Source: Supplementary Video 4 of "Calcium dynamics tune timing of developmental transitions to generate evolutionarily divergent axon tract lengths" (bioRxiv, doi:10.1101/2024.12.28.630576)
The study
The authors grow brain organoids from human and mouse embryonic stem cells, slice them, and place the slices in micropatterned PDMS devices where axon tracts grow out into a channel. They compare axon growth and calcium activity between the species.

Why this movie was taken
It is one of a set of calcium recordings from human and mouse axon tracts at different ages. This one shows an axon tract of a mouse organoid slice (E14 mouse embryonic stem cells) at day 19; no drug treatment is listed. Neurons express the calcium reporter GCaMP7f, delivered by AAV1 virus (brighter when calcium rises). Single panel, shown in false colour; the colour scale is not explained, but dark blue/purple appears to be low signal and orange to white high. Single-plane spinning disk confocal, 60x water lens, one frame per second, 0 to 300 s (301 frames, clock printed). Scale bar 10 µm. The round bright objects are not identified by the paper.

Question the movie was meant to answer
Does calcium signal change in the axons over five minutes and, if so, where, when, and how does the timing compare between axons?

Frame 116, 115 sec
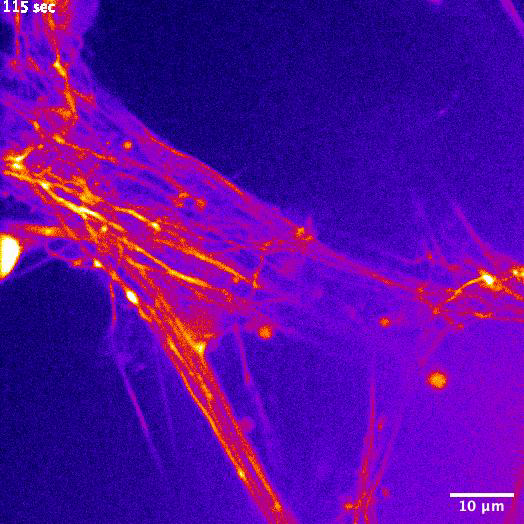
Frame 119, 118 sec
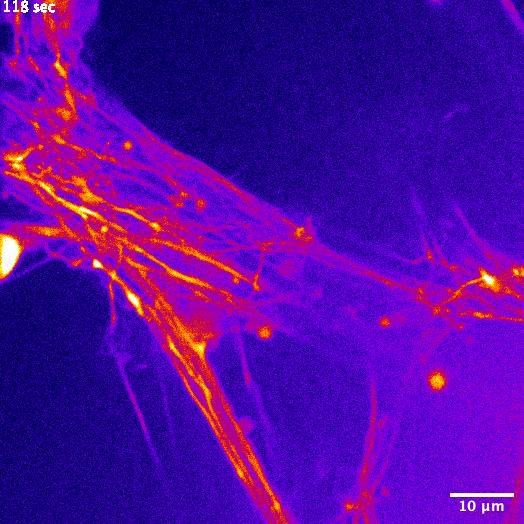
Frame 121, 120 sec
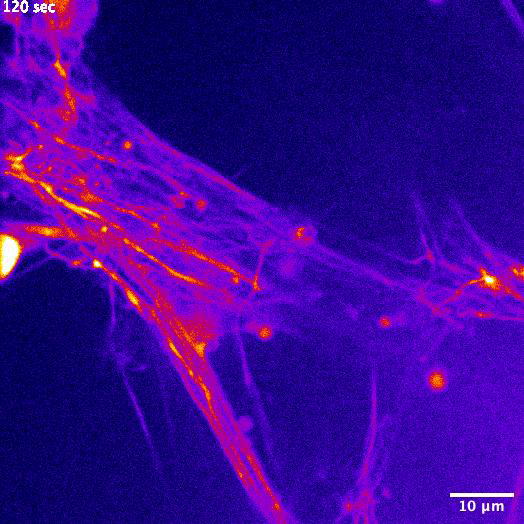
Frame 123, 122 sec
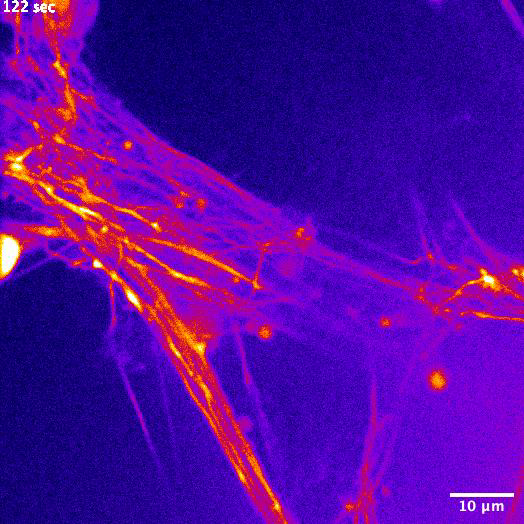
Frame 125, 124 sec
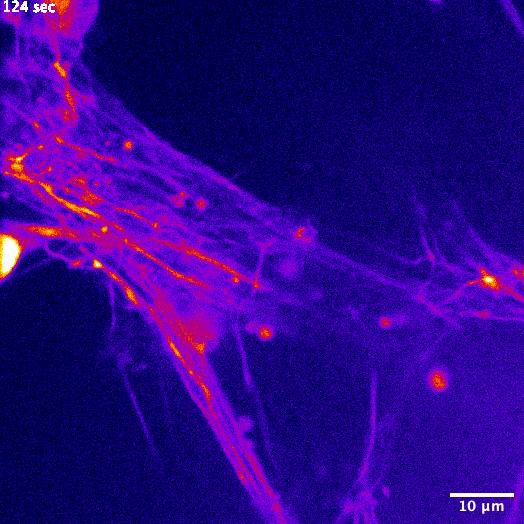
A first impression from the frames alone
Two network bursts with the same three-volley, 4 s structure, about 174 s apart. Seen: shared calcium rises begin at 114, 118 and 122 s and again at 288, 292 and 296 s, with no shared volley between the trains. Known: other cultured cortical networks produce series of volleys separated by long silences. Inference: a recovery step of a few seconds paces the volleys, and a slower one lasting minutes gates the trains. Spacing that repeats to the nearest second in day-19 mouse organoid axons suggests a stereotyped network state, not chance coincidence. The second train is cut off 4 s after its last onset, so a count of three is not established.

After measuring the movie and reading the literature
Mouse organoid axons fire in grouped bursts
In one mouse brain-organoid axon tract, many axons lit up together three times about 3.8 seconds apart, and the same happened again almost three minutes later, a grouped-burst rhythm long known from cultured cortical networks.

What is missing comes first. No blocker was applied to this tract, the recording holds only two trains, and no second mouse day-19 movie exists to repeat it. The one comparable mouse trace in the paper, Fig 3d, has two single peaks about 70 s apart, which speaks against a standard state at this age.

The observation itself holds. Six shared calcium rises occur in two groups of three: near 113.9, 117.5 and 121.3 s, and near 287.7, 291.5 and 295.5 s. No other frame shows a shared rise. Recruitment is broad but not complete. In 30 elongated regions chosen from quiet frames alone and corrected for haze, 17 to 24 respond to each volley, 13 to all six and 4 to none. Dim axons may be missed by the threshold.

A lamp fault does not fit. Eight round bodies rise by smaller ratios than their surroundings, although two of the eight gain clearly more light than the haze near them. Noise in matching frames of the two trains is unrelated, so the second train is no copy. Empty areas brighten as well, most simply from out-of-focus tissue that fires at the same time.

The spacing match is looser than first stated: 3.6 and 3.8 s, then 3.8 and 4.0 s. One-second sampling makes these look equal. The first volley is the largest in each train and the intervals lengthen, as tiring would produce, but that is inference. Signal was falling when another volley was due, so three is favoured, not secure. A single gap of 174 s cannot show periodicity.

Grouped population bursting is the best reading; the proposed fast recovery and slow gate are untested. The synchronous human movie has bursts with varied gaps, while Fig 3c draws two double-peaked bursts about 165 s apart in a human tract. Grouping may therefore be common and variable.

The paper reports synchronous bursts and averages their frequency and duration. In the text and figures checked it does not discuss grouping. Because an event is a segment with one local maximum, grouped volleys can be counted separately.

The pattern is old. Regular superbursts, with minutes between trains, were catalogued in rat cortical cultures in 2006. Models with adaptation and short-term plasticity give similar but faster bunches. What is left is a clear example in mouse organoid axons. Hour-long, faster recordings from several slices, scored for volley count, spacing and train interval and then repeated under AMPA block, would settle it.

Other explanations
Lamp, exposure or display step, about 2%. For: empty areas brighten about as much, in ratio, as axons. Against: bodies rise by smaller and differing ratios, and decay is gradual. 
Spliced or looped frames, under 1%. Noise is unrelated and the rise maps differ. 
One long burst broken by synaptic depression or reverberation, about 30% as mechanism. For: fragmented bursts are known (PMC11589196), and signal does not reach baseline between volleys (about 27-32 against 21-22). Against: nearly 4 s is long for fragments (general knowledge), and dye decay (fitted 1.2-1.6 s for the whole field) may explain the incomplete return. 
Direct axon coupling or a potassium wave, about 3%. No front is seen, but 1 Hz cannot exclude a fast one. 
Movement-triggered bursting, about 5%. Dish movement provokes burst volleys in culture; stage events are not recorded here. 
Chance agreement in count and exact timing between two trains, about 30-40%; it does not account for the grouping itself.

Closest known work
Nearest: PMC1420316 (opened). Dissociated rat cortical cultures show superbursts: periodic trains of about 4-12 bursts, several minutes between trains, with a conserved count in the regular class and usually decaying spike number. Same: two-level timing. Differs: rat dissociated culture on electrodes, usually more bursts per train. Left as new: an example of three-volley trains seen by calcium in axons of a mouse organoid slice. 
PMC3795681 (opened): bunched network spikes from short-term plasticity plus slow adaptation; spacing in a bunch is 1 s or less. 
PMC11589196 (opened): fragmented bursts in human neurons, by synaptic depression. 
PMC11006899 (opened): organoids joined by axons, periodic bursts that become less regular when connected. 
PMC13083800 (opened): mouse forebrain organoids, including line E14, with network bursts; no grouped trains in passages read. 
PMC6739638 (opened): calcium bursts in dissociated human organoid networks, blocked by CNQX; recordings of 2 min or less. 
PMC5802926 (abstract only): repeated superbursts in hippocampal culture.

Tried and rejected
Lamp step, splicing and repeated frames were rejected. My earlier near-total recruitment claim was narrowed: regions chosen without using a volley give 13 of 30 to 16 of 32 in all six. My earlier statement that round bodies barely change was too broad: 2 of 8 add clearly more light than nearby haze. No triplet was found in five other movies. No further volley was seen by 300 s. A first fit script failed and was rerun. A search for superbursts in organoids gave no match, which is weak evidence.

